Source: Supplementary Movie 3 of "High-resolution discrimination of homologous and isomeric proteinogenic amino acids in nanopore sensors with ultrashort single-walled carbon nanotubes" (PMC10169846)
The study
The authors build nanopore sensors from ultrashort single-walled carbon nanotubes inserted in lipid bilayers, and compare ion transport through them with that through two protein pores, MspA and α-hemolysin (αHL), using electrical recording and fluorescence imaging.

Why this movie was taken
It is the αHL movie in the optical comparison of the three pore types. There are no cells. Wild-type αHL is in a lipid bilayer between an aqueous droplet and an agarose hydrogel. The hydrogel holds calcium (0.75 M CaCl2 in the described setup); the droplet holds Fluo-4, a dye that becomes brighter when it binds calcium, and the small nucleotide dTTP (1.0 mM), the test molecule. Calcium crossing a pore meets the dye at the pore mouth. Imaging is by TIRF microscopy (488 nm, 100x objective). Single panel, apparently in false colour (blue to green); no colour scale is given. The methods give a field of 7.1 × 7.1 µm and 20 ms camera frames; no clock or scale bar is visible in the frames seen, and playback speed is not stated.

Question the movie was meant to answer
With dTTP present, what does the calcium-dependent fluorescence at an αHL pore look like over time?

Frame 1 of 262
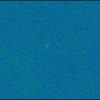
Wild-type α-hemolysin, a toxin from *Staphylococcus aureus*, assembles from seven identical subunits into a mushroom-shaped pore whose β-barrel holds a water-filled channel through the bilayer, about 1.4 nm wide at its narrowest. Lipid alone is nearly impermeable to calcium, so the ion should cross from hydrogel to droplet mainly through such pores, down its steep concentration gradient and with any applied voltage. Fluo-4 binds calcium as it emerges and brightens, then diffuses away and is replaced by fresh dye, so the glow at the pore mouth reports ongoing calcium flux rather than the protein itself. The experiment asks whether dTTP, a negatively charged nucleotide small enough to enter the channel, changes that flux. In electrical recordings, small molecules often block pores for milliseconds or less, and a 20 ms exposure would average such events.

At the start, one site is probably passing calcium: a single compact Fluo-4 spot, roughly 0.3 µm across and so near the optical limit, stands slightly above an otherwise spotless membrane. Its faintness could mean a small driving force, partial obstruction or a brief closure caught within the exposure; one frame cannot separate these, nor prove that the spot is a single pore.

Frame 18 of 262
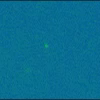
The pore site's calcium delivery is unsteady: it falls, recovers and falls again without ending. Its Fluo-4 spot almost sinks into the background by frame 4, is clearly brighter by frames 7 to 9, weakens again around frame 15 and is bright at frame 18. Calcium-bound dye should clear so small a volume within milliseconds, so the spot probably follows flux closely, and the return at the same place argues for a pore that stayed in the membrane rather than one lost and replaced.

dTTP repeatedly entering the channel could cause the dips, each exposure averaging many short blocks. αHL itself could also be responsible: in other recordings, divalent ions and voltage promote its closure. Photon noise at so weak a signal adds flicker, and without a dTTP-free comparison the cause stays open.

About 2 µm away, a very faint patch appears at frame 18, possibly a second leak, but one frame cannot separate it from noise.

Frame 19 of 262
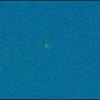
The αHL site keeps passing calcium at about the same rate: its Fluo-4 spot stays in place and as bright as one frame earlier, and the small difference in its outline is within the noise. Because calcium-bound dye should leave the pore mouth within milliseconds, a spot this bright needs fresh calcium throughout the new exposure, so the pore is probably still conducting rather than showing leftover dye. That does not mean the channel is free of dTTP, since blocks much shorter than the exposure would only lower the average.

The faint patch about 2 µm away has gone, which weakens the idea of a second leak there. It was most likely noise, although a very brief opening cannot be excluded. The only persistent calcium entry seen so far is at the original site.

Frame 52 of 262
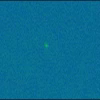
The αHL pore's calcium delivery weakens and recovers repeatedly, and twice almost stops for a single frame. Fluo-4 is bright at frames 29 and 30, about a third dimmer at 34 to 37, recovered at 38 to 40, nearly lost at 41, fully back at 42, nearly lost again at 48 and restored by about 50 to 52. Such full recovery argues against a fading calcium gradient or dye loss, and favours a reversible obstruction or closure of the channel. Both near-losses leave about a third of the usual signal, far outside the background scatter. If each frame is one 20 ms exposure and the display is roughly linear, the channel was shut for most of each, something over 10 ms in all. A single dTTP visit to αHL would probably be shorter, so many blocks close together, an unusually long block or the pore's own gating are all possible; this movie cannot decide.

The site also stays put, and the uneven membrane background keeps its place too, so the movie was not re-centred on it. Toxin monomers can diffuse micrometres within a second in such bilayers, although assembled complexes slow markedly (perfringolysin O, PMC10086847), so this pore is probably held in place, perhaps by the hydrogel. No second calcium entry has become established.

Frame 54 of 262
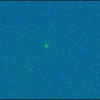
The αHL pore stays in its conducting state: Fluo-4 at its mouth is bright in each of three successive frames, and the gain by frame 54 is no larger than other recent swings. The recovery after the one-frame loss at 48 is therefore holding, and was not a momentary reopening. If dTTP is still visiting the channel, its blocks must now be too short or too sparse to pull down the average flux noticeably.

The calcium-bound dye also remains confined to the pore mouth, with no growing halo and no rise across the surrounding membrane. The entering calcium is probably diluted quickly into the droplet; in a similar optical recording the droplet contained the chelator EDTA (PMC10086847), which would help keep the signal local, though whether one is present here is not stated. No second site of calcium entry appears.

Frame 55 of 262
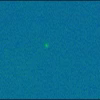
The αHL pore keeps conducting with no resolvable change: Fluo-4 at its mouth is about as bright as one frame earlier, and the slight shift of its brightest point is far smaller than the spot itself, so it is better explained by photon noise than by the pore moving in the lipid. Calcium entry has therefore lasted through one more exposure, with no sign of a block or closure long enough to lower the average.

The signal over the whole membrane rises by about 3% in this one frame, nearly equally on both sides of the pore. Calcium spreading from the channel should instead form a halo that falls off with distance, so this is probably flicker in illumination or recording rather than calcium building up in the droplet or a new leak.

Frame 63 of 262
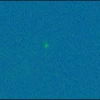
The αHL pore passes calcium through most of this interval, apart from one short, partial drop. Fluo-4 at its mouth stays bright through frame 59, is about a third dimmer at frame 60, has partly returned at 61 and 62 and is back near its earlier level at frame 63. The weakening is shallower than the near-losses at frames 41 and 48. If each movie frame is one 20 ms exposure, it lasted tens of milliseconds.

Some calcium evidently still crossed at frame 60, because the spot never vanished. The channel may have been fully shut for part of the exposure, held in a partly conducting state, or interrupted by a cluster of brief dTTP blocks. Noise alone is an unlikely cause, because the drop is several times the usual frame-to-frame scatter and recovers over three frames.

The surrounding membrane signal has fallen back by frame 63, which supports reading its earlier rise as background flicker rather than accumulating calcium.

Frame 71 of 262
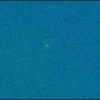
The αHL pore delivers calcium in a brief surge, then drops back to a weaker flow without shutting. Fluo-4 at its mouth dips slightly at frame 64, is clearly brighter at frames 66 and 67, falls by frame 68, partly recovers at frame 70 and is dimmer again at frame 71 than at frame 63.

If this is one pore under constant voltage, its unobstructed flux should set a ceiling. The surge then suggests that the ordinary level, including that at frame 63, already averages open time with blocks or partial closures. dTTP visits becoming sparser and then more frequent could produce this pattern, as could αHL's own gating or a second pore opening within the same unresolved spot. Fluctuating illumination is less likely, because the surrounding membrane does not brighten in step with the spot. Photon noise probably explains some of the smaller swings.

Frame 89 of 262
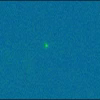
The αHL pore moves back into a high-flux state in two steps separated by a sharp drop. Fluo-4 at its mouth stays near the weak level of frame 71 until 77, brightens abruptly at 78 and holds through 82, falls at frame 83 to about where it began, then jumps at 85 to its strongest level yet, roughly twice the starting level. It keeps that level through 88 and is only modestly lower at frame 89.

Calcium delivery has now surged more than once, which supports the idea that the weaker levels are a reduced average rather than the pore's full flux. The drop at frame 83 shows that the first rise was not simply a lasting increase in driving voltage, or a second pore that inserted and stayed open. The same channel may be alternating between freer and more obstructed periods, through clustered dTTP blocks or its own gating. A second, flickering pore in the same spot, or one that joined only at frame 85, remains possible.

The surrounding membrane signal does not rise with the spot, so calcium entry remains local.

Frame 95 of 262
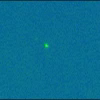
The αHL pore continues in the high-delivery state it entered at frame 85. After the modest one-frame dip at 89, Fluo-4 at its mouth recovers at 90 and stays bright in every frame to 95, without the deep drop seen at frame 83. Because the dye there must be continually resupplied with calcium, the channel has probably entered a freer period, with fewer or shorter dTTP blocks or less gating of its own. A second pore joining within the same unresolved spot would look similar, so this level cannot yet be called one pore's full flux.

A very faint patch about 0.8 to 0.9 µm from the pore shows at frame 91 and again around frames 93 to 95. Over the movie so far its signal tends to rise and fall with the pore's own, at roughly a tenth of the strength or less. An independent second leak should not follow the first, so the patch is more probably light from the same pore spread by the optics.

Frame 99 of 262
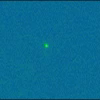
The αHL pore holds its high calcium delivery. Fluo-4 at its mouth stays bright in every frame from 95 to 99, and the slight weakening at frame 99 is within the usual flicker. The high state has now lasted fifteen frames since frame 85, about 0.3 s if each is one 20 ms exposure, interrupted only by the modest dip at 89.

This steadiness bears on the earlier dim spells. With dTTP at a fixed concentration, independent brief visits should average to a nearly constant flux in each exposure, lowering it without producing long bright and dim periods. My earlier appeal to clustered dTTP blocks therefore needs some extra cause for the clustering; slower gating by αHL, or a second pore in the same spot, explains the spells more simply. Brief dTTP blocks may still be occurring unresolved.

The faint patch about 0.9 µm away no longer stands clear of the background grain after frame 95, so a second leak there has not become established.

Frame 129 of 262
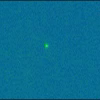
The αHL pore stays in its high-delivery state: Fluo-4 at its mouth is bright in every frame from 99 to 129, strongest near 111 and lowest near 126, still well above the ordinary level before frame 78. If each frame is one 20 ms exposure, this state has lasted about 0.9 s since frame 85, with no deep drop at all. The slow, modest swings suggest that neither the calcium gradient nor the fresh dye supply is seriously running down. They also fit independent dTTP visits too brief to resolve, which would lower the average without producing dim spells. The earlier spells therefore still look more like slow αHL gating or a second pore in the same spot.

A very faint patch about 0.9 µm away shows again near frames 104, 114 and 124, but not clearly at frame 129. It lies where the earlier one did and, averaged over this bright state, is about twice as strong as before it, in step with the pore. That favours spread light from the same pore over an intermittent second leak.

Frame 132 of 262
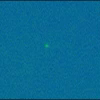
The αHL site abruptly leaves its long high-delivery state for a weaker one, without shutting completely. Fluo-4 at its mouth is still bright at frame 130, drops sharply by frame 131 and stays about as dim at frame 132, in the same place. A fall between neighbouring frames argues against a running-down calcium gradient or dye supply, which should decline gradually. The membrane background is nearly unchanged when the spot first dims, so weaker illumination is also unlikely to be the main cause.

Because a clear spot remains in two successive frames, the site may have entered a partly conducting state, or one of two unresolved pores may have closed. Independent, brief dTTP blocks should not produce such a step; an unusually long partial block or closely clustered blocks could. Two dim frames are too few to show that the lower level is stable.

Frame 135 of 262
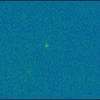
The αHL site stays in its weaker delivery state at first, then begins a modest recovery. Fluo-4 at its mouth strengthens only slightly from frame 132 to 133, changes little at frame 134 and is somewhat brighter by frame 135. The weaker spell has therefore outlasted a single exposure, which argues against one photon-noise dip. The climb is gradual and small, unlike the abrupt fall at frame 131, so it does not look like a closed second pore simply reopening. A partly conducting channel, or one flickering between open and blocked so that its open fraction slowly rises, would fit better, but so few noisy frames cannot rule out either.

The surrounding membrane signal also rises slightly by frame 135, so part of the gain may be shared background rather than extra calcium flux. A diffuse, very faint patch about 2 µm away at frames 134 and 135 is too weak to call a second leak.

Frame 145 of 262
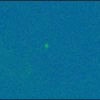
The αHL site keeps passing calcium but does not return to a steady high-delivery state. Fluo-4 at its mouth weakens from frame 135 to a low at frame 138, partly recovers by frames 140 to 142, peaks at frame 143 and by frame 145 is back near where it began. The slow recovery I suggested at frame 135 was therefore not sustained. Two fixed conductance levels would have to switch often to produce this pattern; a channel whose open fraction varies between exposures fits at least as well, through αHL gating or irregular obstruction. Photon noise probably adds to the single-frame peak. The nearby membrane signal does not brighten with that peak, so uneven illumination is unlikely to explain it.

The diffuse patch about 2 µm away recurs faintly, including at frames 138 and 145. Its recurrence weakens pure noise as the explanation, but without the compact spot expected at a pore mouth it is more probably uneven background than a second αHL pore.

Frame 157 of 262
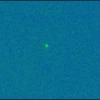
The αHL site keeps delivering calcium throughout, at an intermediate rate that rises only at the end. Fluo-4 at its mouth changes little from frame 145 to 147, is slightly dimmer at frame 149, recovers by about 151 to 153 and is clearly brighter at frame 157. The swings are smaller than those between frames 135 and 145, so the channel's average open fraction has probably become steadier. Brief, independent dTTP visits could still be lowering that average without being resolved. The final gain could mean fewer blocks, less gating or a second pore reopening in the same spot, but one brighter frame does not establish a return to the high-delivery state. The surrounding membrane signal also rises slightly then, though less than the spot.

The diffuse patch about 2 µm away fades by frames 155 to 157, while the fainter one about 0.9 µm away is just visible again at 157. Neither becomes the steady, compact spot expected of a second pore that stays open.

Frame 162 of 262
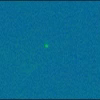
The αHL site keeps passing calcium but does not settle at the higher rate hinted at by frame 157. Fluo-4 at its mouth weakens at frame 158, stays modestly dim through 160, brightens again at 161 and is slightly lower at 162, never nearing the loss seen around frame 41. The pore therefore probably remains in the intermediate state, with a fluctuating open fraction. Photon noise may account for much of these small swings, and neither individual dTTP blocks nor αHL gating steps can be picked out.

Shared illumination does not explain the rise at frame 161, because the surrounding membrane signal is no higher then, and perhaps lower, than at frame 160.

The patch about 0.9 µm away is not clear after frame 157, so it still gives no evidence of a lasting second pore. The diffuse one about 2 µm away reappears faintly at frames 161 and 162, still without a compact centre, so uneven background remains its likelier source.

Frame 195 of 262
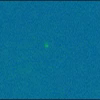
The αHL site stays in a weaker delivery state, but twice comes close to stopping. Fluo-4 at its mouth declines modestly after frame 162, nearly vanishes at frame 168 and is back at 169. It is weak but steady from about 174 to 185, dips again to about two thirds of that at 187, and by 195 is somewhat dimmer than at 162. The loss at 168 is nearly as deep as that at frame 41, and like it lasts one frame. If each frame is one 20 ms exposure, the channel was probably shut for much of that exposure, by an unusually long or clustered block or by its own gating.

The site has not regained a sustained high state since the fall at frame 131, about 1.3 s earlier. One dTTP molecule blocking the channel for so long is improbable, given the millisecond or shorter visits typical of small molecules in other recordings. A long-lived, partly conducting form of αHL, or the lasting closure of one of two unresolved pores, is more plausible, with brief dTTP blocks possibly averaged into either.

The diffuse signal about 2 µm away remains broad and without a compact centre, so it still looks like uneven background.

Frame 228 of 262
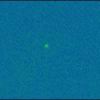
The αHL site leaves its weaker state for a moderately stronger one, well short of the earlier plateau. Fluo-4 at its mouth stays modest from frame 195, apart from a brief rise at 209 and 210, then steps up by about a quarter at frame 221 and holds that level steadily to 228. Eight bright frames in a row rule out a single noisy exposure, and the surrounding membrane signal does not rise with them, so stronger illumination is unlikely too. Frames 213 to 220 contain only two distinct images, so the calm just before the step is shorter than it looks.

The new level is only about 60% of that held from frame 85 to 130. It therefore does not look like the full reopening of a second pore, and one of two pores staying closed remains possible. αHL passing between partly conducting forms, a slow obstruction easing or a rising open fraction would explain the partial gain. A depleted calcium gradient or dye supply would not restore itself this way. Brief dTTP visits may still be averaged into every level, but they alone do not explain such slow changes.

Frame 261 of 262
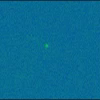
The αHL site drops from its moderately raised delivery three times, each time recovering. Fluo-4 at its mouth is bright to frame 232, falls at 233 and further at 234, and is back at 235. It drops by about a third at 251 to 253 and returns at 254. At frame 259 it almost disappears, the deepest loss of the movie, yet at 260 and 261 it is as bright as at 258. If each frame is one 20 ms exposure, the channel was shut for nearly all of the exposure at 259, but for no more than a few tens of milliseconds. The surrounding membrane barely changes at 259, so lamp fluctuation does not explain it.

These losses again favour a reversible block or closure over an exhausted gradient or dye. The near-extinction is also informative about the number of pores: if two shared the spot and both were conducting, both had to stop within the same exposure. A long dTTP block, a burst of short ones or αHL's own gating could each do this in one pore, and assigning it to dTTP would need a dTTP-free αHL recording. Over the whole movie, calcium entry with dTTP present is local, persistent and fluctuating, with no lasting second site established.

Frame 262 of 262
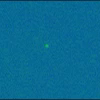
The αHL site does not visibly change in the last frame: Fluo-4 at its mouth stays as bright as one frame earlier and in the same place, and the small difference in the spot's outline is within the noise. Since calcium-bound dye should leave so small a volume within milliseconds, calcium was probably still crossing during this final exposure. The movie therefore ends with the pore conducting at an intermediate rate, about half that of the long plateau before frame 131, rather than closed or lost from the membrane. The near-loss at frame 259 has been fully reversed.

The surrounding membrane shows no halo and no new compact spot, so calcium entry remains local to this one site. Brief dTTP blocks may still be hidden within the average.

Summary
Α-Hemolysin forms a water-filled channel through a bilayer that otherwise holds calcium back. Calcium entering the droplet binds Fluo-4 at the pore mouth, so the local glow reports flux averaged over each exposure. If each frame is one 20 ms exposure, the movie lasts about 5.2 s, although frames 213 to 220 hold only two distinct images. One fixed site carries the only established calcium entry. It starts weak and fluctuates, rises at frame 78, falls at 83 and jumps at 85. From frame 85 to 130 (about 1.7 to 2.6 s) it delivers calcium strongly and, apart from a modest dip at 89, steadily. It then drops within one frame at 131 to about half that level. It rises only moderately at frame 221, to about 60% of the plateau, and ends near half of it. On top of these slow levels the spot almost goes out for single frames at 41, 48, 168 and 259, the last being the deepest, and dips for one to three frames elsewhere. Each loss reverses while the membrane signal stays level. This argues against an exhausted gradient, dye loss or lamp flicker, and favours changes in the pore's open fraction or in the number of open pores.

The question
The movie answers it largely. With dTTP present, the αHL site gives a compact, stationary Fluo-4 spot that blinks only briefly and is otherwise present almost all the time, on top of slow changes between a lower and a roughly twofold higher level. By comparison, the paper's nanotube and MspA spots, also with dTTP, vary about twice as much relative to their mean. The authors describe the blinking as dTTP blocking calcium. The brief near-losses fit that, but each needs the channel shut for most of an exposure, longer than the visits expected of one small molecule, so they would be long blocks or bursts of short ones. None of the three movies is a dTTP-free control. αHL gating therefore remains an alternative, and a second unresolved pore remains one for the slow levels. Photon noise does not explain the near-losses, which far exceed the background scatter.

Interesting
First, the site holds different flux levels for tens of frames, with an abrupt, roughly twofold fall at 131. αHL may have a slow, partly conducting form, or two pores may share the spot. The signal lost at 131 and the signal that remains are centred within about 20 nm of each other, so two pores would have to sit almost side by side, which I think less likely. I am confident of the fall, but not of its cause, and the false-colour scale need not be linear. Simultaneous electrical recording of a single pore, with and without dTTP and at several voltages, would test this.

Second, the site stays put, within a few tens of nanometres, while the uneven background also keeps its place, so the movie was not re-centred. In a similar bilayer, monomers of another toxin diffuse at about 1.5 µm² per second and slow markedly as complexes assemble (PMC10086847). Hydrogel contact may hold this pore. Tracking labelled αHL and lipid on different hydrogels would help.

Third, a faint patch about 0.8 to 0.9 µm away recurs in one place throughout. Its strength follows the pore's, at roughly a tenth or less, and extrapolates to nothing when the pore is dark, so it is probably light from the same pore spread by the optics rather than a second leak. A broader patch about 2 µm away does not follow the pore and is several times wider than a pore spot, which fits uneven background. I am fairly confident of both. Imaging a fluorescent bead at the same position would confirm the first.

